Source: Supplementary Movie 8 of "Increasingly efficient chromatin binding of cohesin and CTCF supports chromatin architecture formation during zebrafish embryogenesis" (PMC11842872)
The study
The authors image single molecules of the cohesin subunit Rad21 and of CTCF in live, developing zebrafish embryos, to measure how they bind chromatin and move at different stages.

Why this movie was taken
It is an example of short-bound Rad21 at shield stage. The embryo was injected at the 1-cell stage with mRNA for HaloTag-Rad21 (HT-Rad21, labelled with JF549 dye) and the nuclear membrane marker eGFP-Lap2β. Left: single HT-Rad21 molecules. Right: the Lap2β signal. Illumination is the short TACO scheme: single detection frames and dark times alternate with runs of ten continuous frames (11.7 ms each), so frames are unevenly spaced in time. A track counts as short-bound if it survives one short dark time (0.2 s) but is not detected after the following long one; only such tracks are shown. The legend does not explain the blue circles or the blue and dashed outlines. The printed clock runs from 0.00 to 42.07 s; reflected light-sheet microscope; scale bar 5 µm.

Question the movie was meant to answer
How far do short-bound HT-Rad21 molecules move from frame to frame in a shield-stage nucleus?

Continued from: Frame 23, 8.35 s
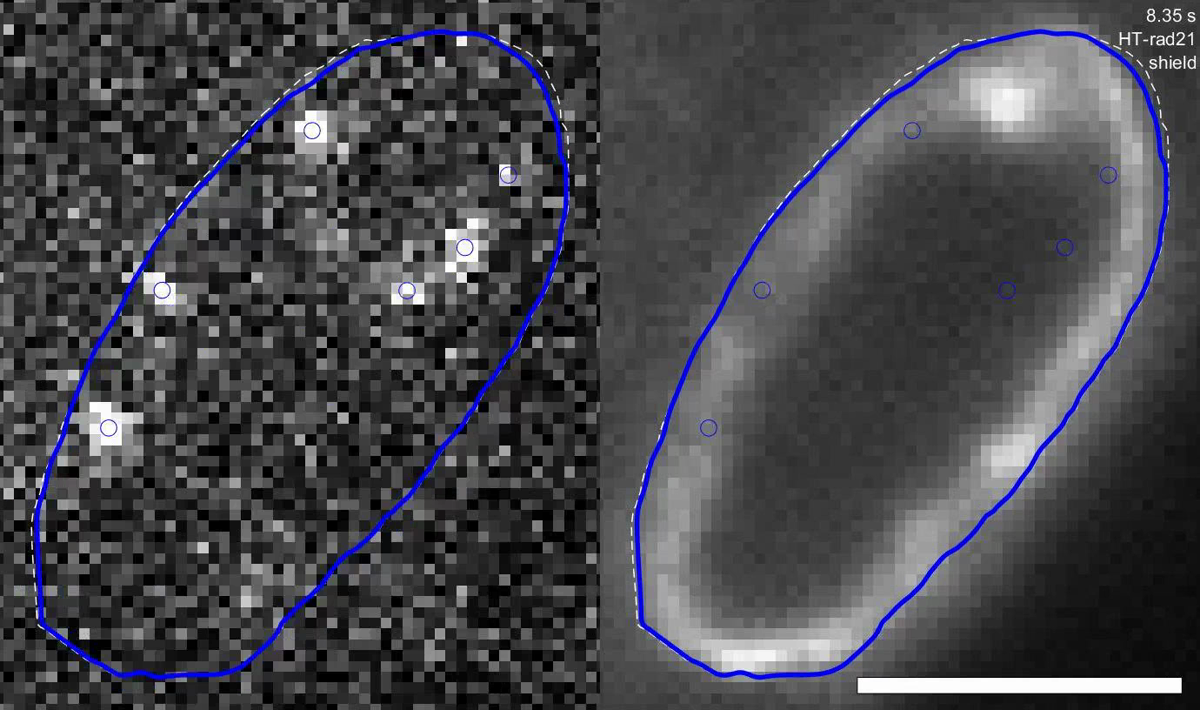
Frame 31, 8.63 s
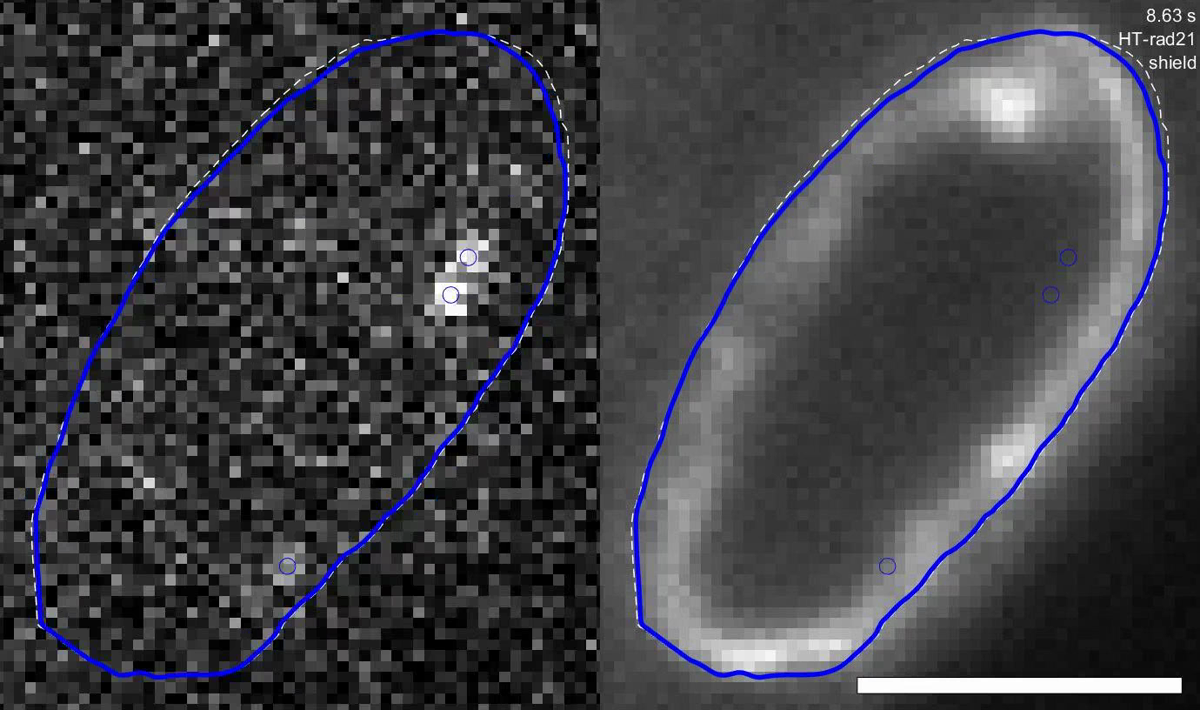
Chromatin holds most of the visible Rad21 across the 0.2 s dark time, but three spots vanish during the continuous frames that follow. The uppermost and the two left-rim molecules first stay within about 0.2 µm. Then the uppermost and the upper left-rim spot are lost between neighbouring 11.7 ms frames, and the lower left-rim spot by about 25 ms later. With no such loss in the longer dark interval, bleaching or blinking is at least as likely as release.

The two right-interior molecules remain. The upper shifts about 0.15 µm overall. The lower appears about 0.5 µm away after the dark time, then makes smaller steps, so it may be loosely held or another molecule. One apparent jump between them is probably the pair merging into one detection.

The dim spot near the upper right rim is detected on and off but gives signal in every frame, staying within about 0.2 µm, so it is probably a held molecule slightly out of focus, although another stable source of light could look the same. A faint lower-end detection comes and goes. No short-bound track is marked.

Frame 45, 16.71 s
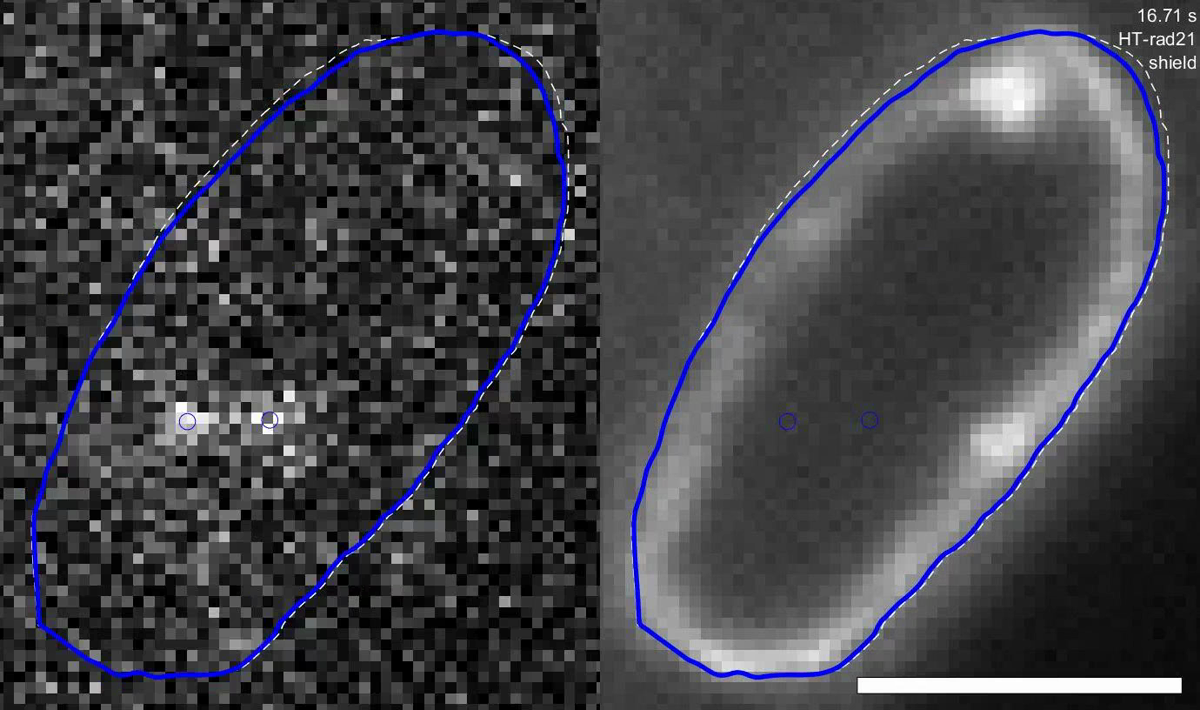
One Rad21 site outlasts the others: the dim spot near the upper right rim is again present through the burst at about 12.8 s, near the place it held at 0.00 s. It strays by about 0.5 µm for one frame and returns, probably poor localization of a weak spot. This looks like long-bound cohesin, although a stable non-Rad21 source cannot be excluded.

A new central-interior spot and the upper of the right-interior pair reappear within about 0.15 and 0.2 µm after some 4 s. The central one then stays within about 0.2 µm throughout the burst, as expected for chromatin-bound cohesin, but is gone by 16.71 s. The right-interior one is held until a late step of about 0.3 µm and is then lost; its lower partner had already vanished or moved about 0.8 µm.

Near the upper end one molecule takes steps of about 0.25–0.65 µm per frame before two of about 0.13 µm, then disappears, as expected for diffusion with a brief slow phase. At the end of the burst the central and right-rim detections alternate.

Two spots then appear in the lower interior, nearly 3 µm from the central molecule, so they are probably different ones. No short-bound track is evident. The Lap2β outline has shifted by about 0.1 µm, so nuclear movement may contribute to slow displacements.

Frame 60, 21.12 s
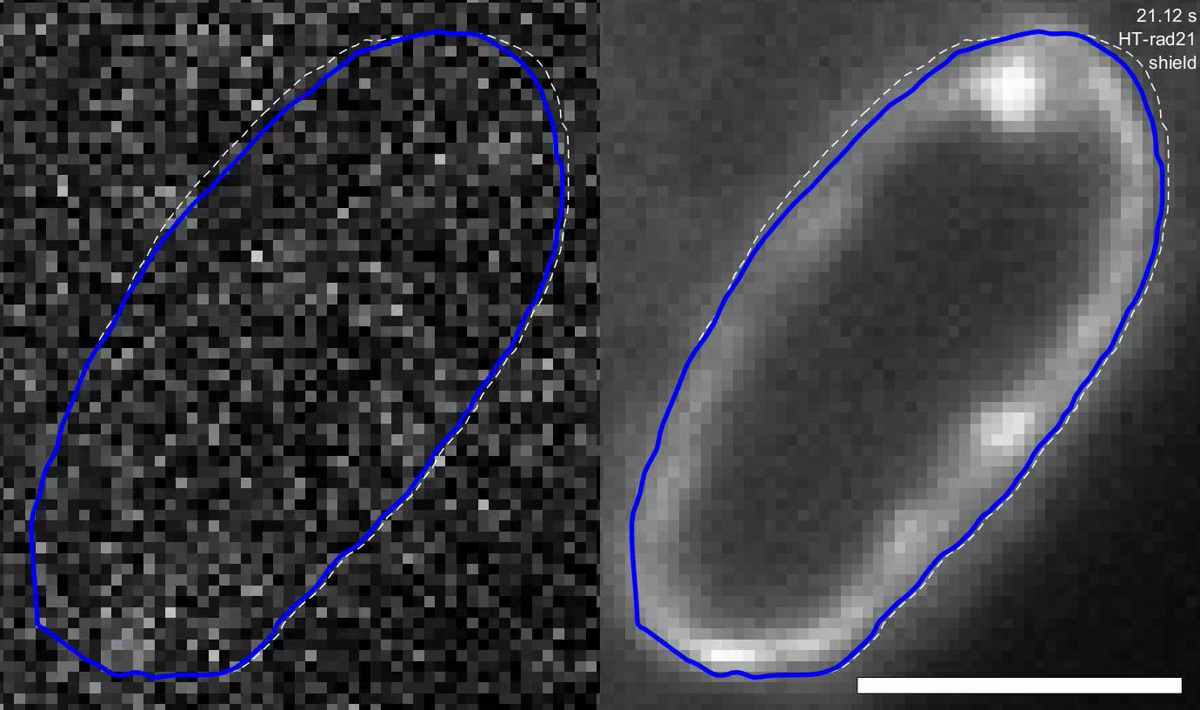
Most of the visible Rad21 is unbound or only briefly bound here. Neither lower-interior molecule is found again after the 0.2 s dark time; the nearest detection lies about 0.9 µm from one site and 1.6 µm from the other. One central molecule, if it is the same one throughout, stands still for a frame, then takes steps of about 0.15–0.5 µm and covers 1.1 µm in some 80 ms before it is lost. That is about what diffusion at 1–2 µm²/s would give.

On the left side three spots line up between the lower interior and the rim, and 12 ms later one bright, smeared signal lies at the rim. After another 23 ms one spot lies 1.25 µm away inside the nucleus and a brighter one about 2 µm away, outside it. The latter could be cytoplasmic HT-Rad21, made from the injected mRNA, or an autofluorescent particle; it does not show nuclear export.

The upper-right-rim site is the exception: it stays faintly visible through the burst to 17.01 s.

After the roughly 4 s gap, a lone lower-end spot flickers and is missed by 21.12 s. Bleaching may be depleting the visible pool. The Lap2β outline has shifted by about 0.15 µm in all, suggesting slight nuclear movement. No short-bound track is marked.

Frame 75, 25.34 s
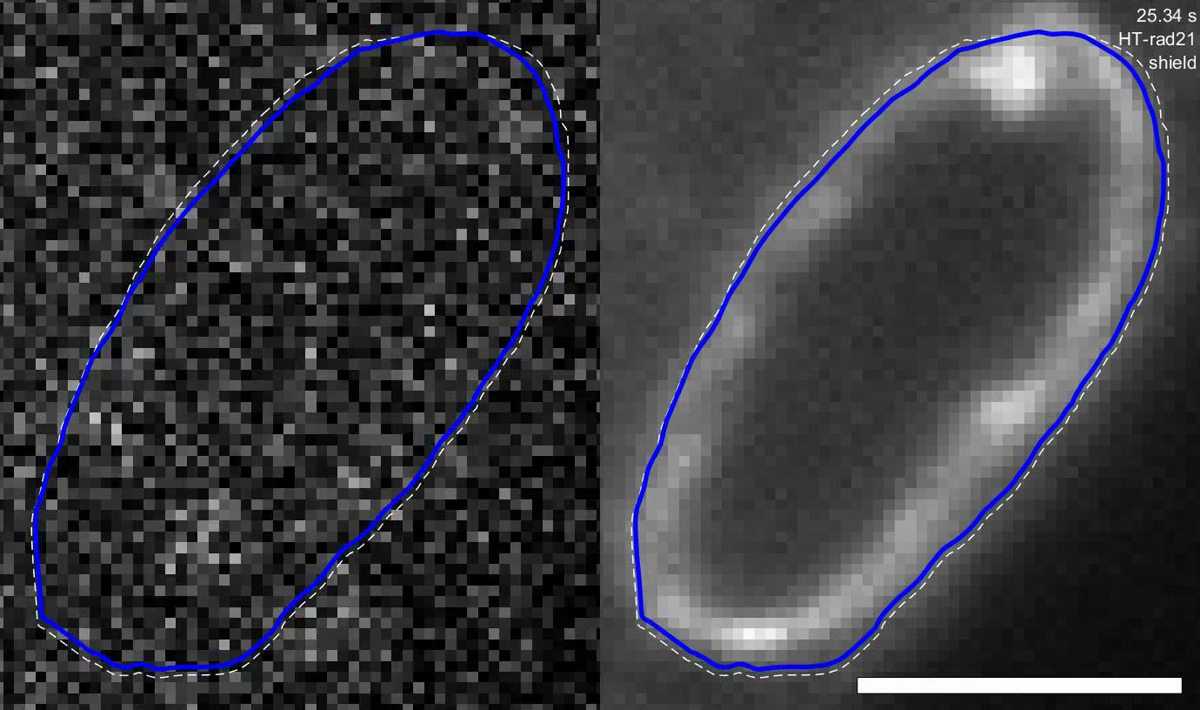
At the lower end the flickering Rad21 spot returns within about 0.15 µm, so its earlier disappearance was probably blinking or a missed detection. It then moves 0.1–0.3 µm per frame while a second molecule brightens about 1 µm away and steps by up to 0.4 µm. Neither is found again after the 3.9 s gap: the nearest detection lies about 2 µm off.

After the gap, one molecule at the upper left rim holds tightly. It appears at 25.26 s, stays within about 0.15 µm for six frames (58 ms) with steps of 0.03–0.16 µm, then is lost within about 25 ms, as expected for a brief chromatin contact ended by release, bleaching or defocus. The nearest detection before the dark time lay about 0.8 µm away, so it arrived or became visible during that time. A weak spot near the upper right rim persists through most of the burst; allowing for nuclear movement it lies about 0.3 µm from the long-lived site there.

A lower-interior spot is replaced by a diffuse signal nearby that stays rather than fading. A bright signal first overlaps the lower right rim, then lies outside the nucleus for the rest of the burst; it may be cytoplasmic HT-Rad21 or autofluorescence.

The whole Lap2β outline moves about 0.3 µm along the long axis across the gap, so nuclear motion limits matching over seconds. No short-bound track is evident.

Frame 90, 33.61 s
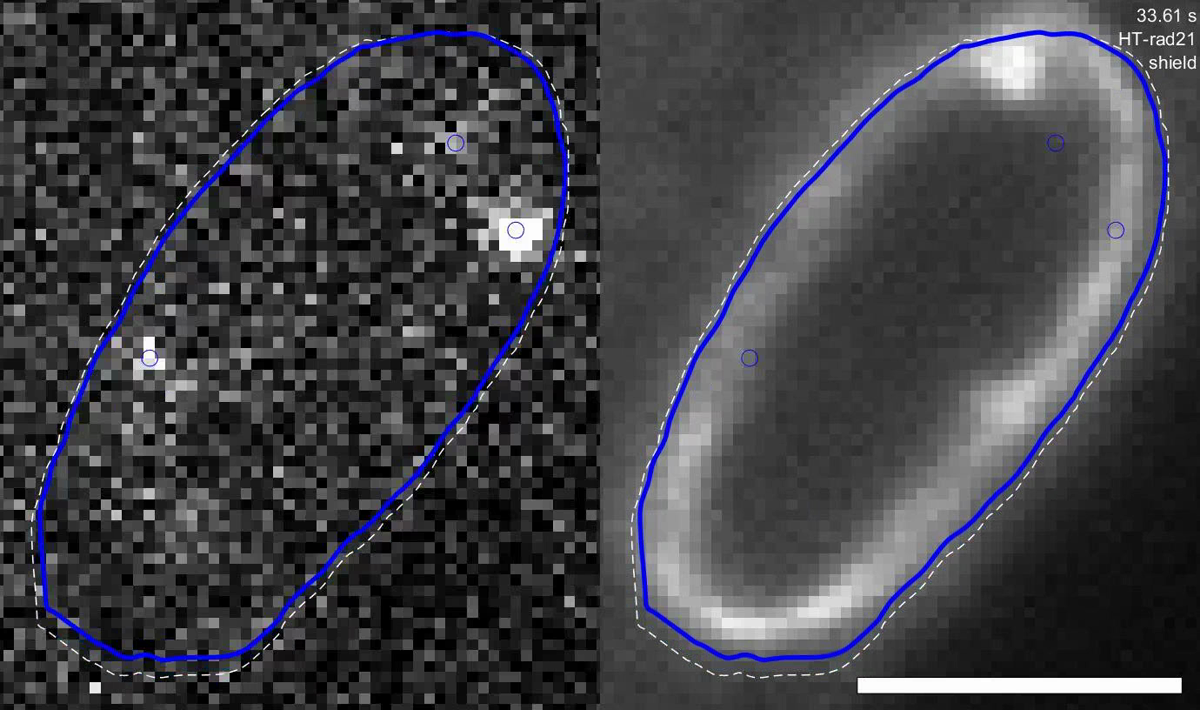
One weak Rad21 site proves persistent while the rest changes over. The diffuse lower-interior signal stays within roughly 0.3 µm in every frame of the burst and across two roughly 4 s gaps. The site was dark until about 25.2 s, which argues against fixed background and favours a molecule held slightly out of focus. The nucleus shifted in the same gap as it appeared, however, so an older structure may simply have come into focus.

At 29.44 s a bright molecule near the lower right rim begins a run of eight frames. It makes three steps of 0.1–0.2 µm, jumps about 0.4 µm, then makes three more of 0.15–0.2 µm as it brightens, ending about 0.45 µm from its start, and is gone 12 ms later. Two loose pauses joined by a jump would suit weak, repeated chromatin contact, although diffusion near 1 µm²/s with localization error could look similar.

By 33.61 s, three detections occupy new sites. The one overlapping the right rim is unusually bright and broad, perhaps several molecules or an autofluorescent particle. The bright spot outside the nucleus, still there at 25.37 s, shows that such signals are not all nuclear.

The Lap2β outline shifts about another 0.1 µm toward the upper end. No short-bound track is evident.

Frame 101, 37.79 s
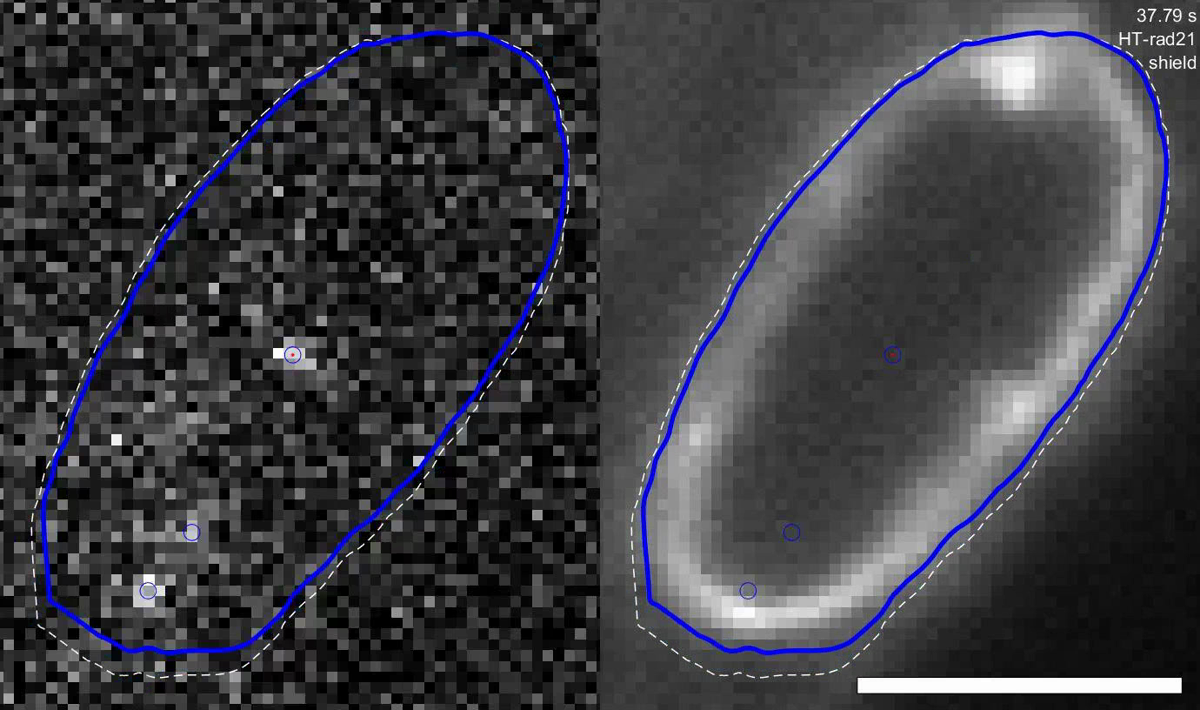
One Rad21 molecule in the central nucleoplasm moves on steadily without a clear pause. Over eight frames at 33.64–33.72 s it takes steps of about 0.1–0.4 µm and covers 0.8 µm in some 80 ms, about what diffusion at 1–1.5 µm²/s would give. Any chromatin contact it makes is too short to see here.

The left-side molecule shifts by 0.2–0.45 µm per frame yet stays within about 0.45 µm for 35 ms, then is lost, so it is at most loosely held. The unusually bright signal at the right rim is gone one frame later. It is at the site in neither neighbouring frame, which argues against a held cluster and favours a fast-moving particle.

After the roughly 4 s gap, a compact central molecule is seen at 37.59 s, about 1.6 µm from the earlier one and so probably different. A detection 0.53 µm away after the 0.2 s dark time carries the short-bound marker, the first since the opening burst. If the two are one molecule, it wandered clearly less than the 1 µm or so expected of free Rad21, but more than the 0.1–0.2 µm typical of held spots. The lower-interior signal, weaker late in the burst, returns within roughly 0.4 µm, modestly supporting a persistent site. The Lap2β outline is almost unmoved.

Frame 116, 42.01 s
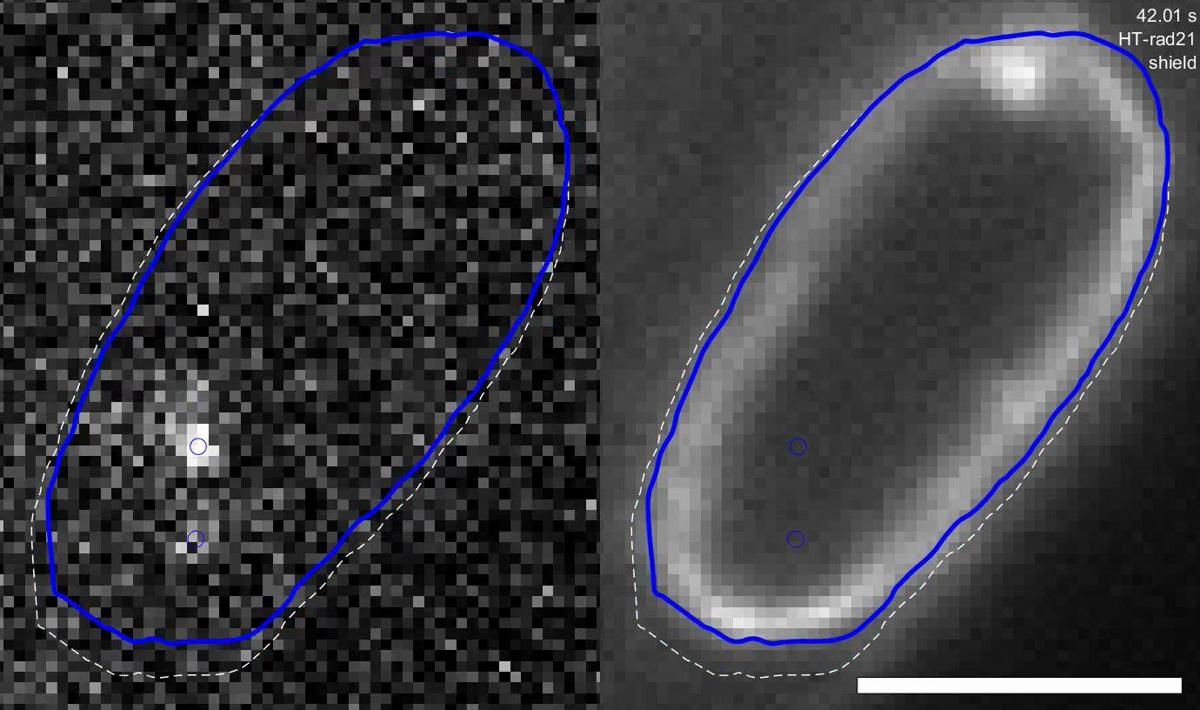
The selected short-bound Rad21 molecule tightens its hold during the burst instead of escaping. Its first two steps are each about 0.27 µm, out and partly back. All seven that follow are 0.15 µm or less, and the last three about 0.1 µm, close to what well-held spots show. Over some 105 ms it never strays more than 0.3 µm and ends about 0.2 µm from its start, where free diffusion at 1 µm²/s would typically carry it about 0.65 µm. A chromatin contact that begins loose and becomes firmer is likely, although one track could stay close by chance.

After the roughly 3.9 s gap, the marked track is gone, as selection requires. Another molecule appears about 1 µm away; the detection after the next 0.2 s lies about 0.6 µm farther, so it is mobile or a different molecule.

The faint lower-interior signal is missed in places by the detector but is present through both bursts, within about 0.4 µm. That strengthens the case for a persistent site, though not for bound Rad21 over a structure that drifted into focus. The lower-end spot blurs, drops out and is detected again about 70 ms after the first frame, so it is not simply lost. Lastly, a left-interior spot shifts about 0.25 µm and roughly doubles in brightness within 12 ms, probably entering focus or gaining a neighbour.

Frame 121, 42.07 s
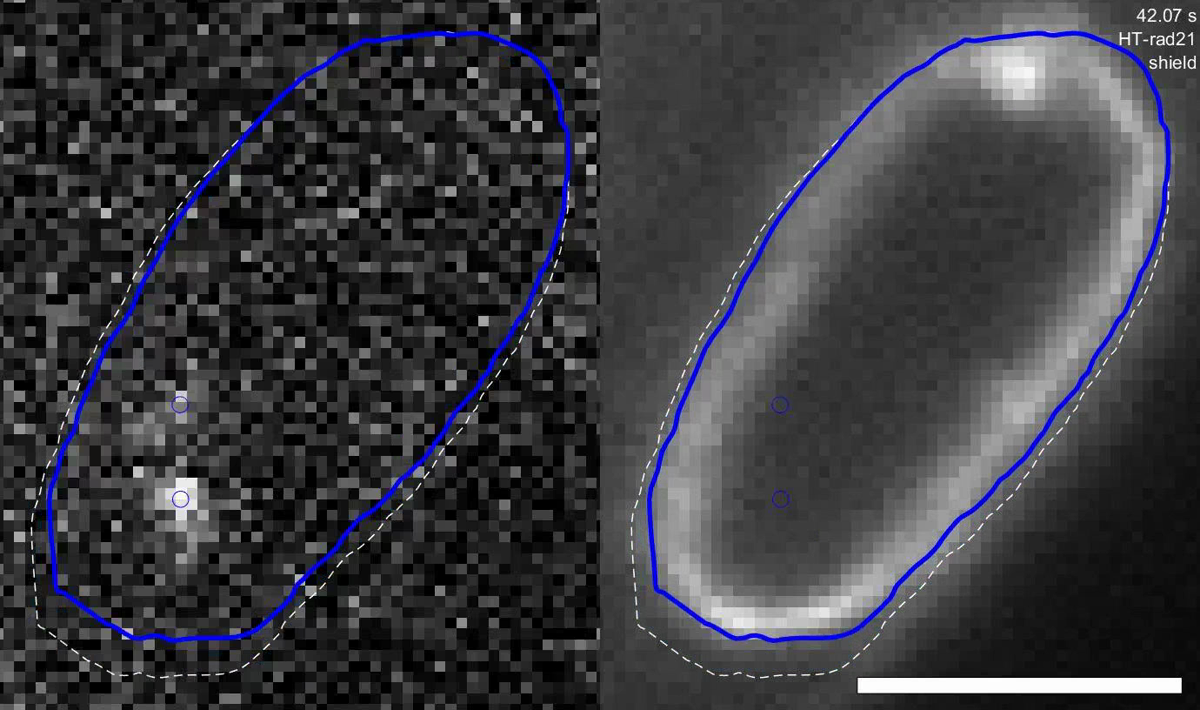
The left-interior Rad21 signal breaks up in this last burst, which suits mobile or loosely held molecules better than stable cohesin. The bright spot moves only about 0.15 µm in the first 12 ms, then a weaker spot appears about 0.65 µm toward the left rim, leaving faint signal behind. Two detections follow, supporting a second nearby molecule as the cause of the earlier brightening. If linked correctly, the lower one then steps about 0.3, 0.7 and 0.3 µm, consistent with diffusion. The large step ends less than 0.5 µm from the lower-interior site, however, so it may be a switch to another molecule. The upper one stays within about 0.3 µm over 23 ms, perhaps touching chromatin briefly.

The lower-interior signal dims to a haze before that detection falls beside it, so bound Rad21 there remains unproven. The membrane picture is not renewed in these frames, so it says nothing about the envelope, and no short-bound track is marked.

Overall, the three selected short-bound molecules made 27 steps of 0.03–0.47 µm per frame, median 0.15 µm. Four bright unselected spots in the first burst moved only 0.06–0.09 µm (medians). The selected molecules alternate between confined and looser motion, which suggests weak, intermittent chromatin contact, but three tracks cannot define the population.

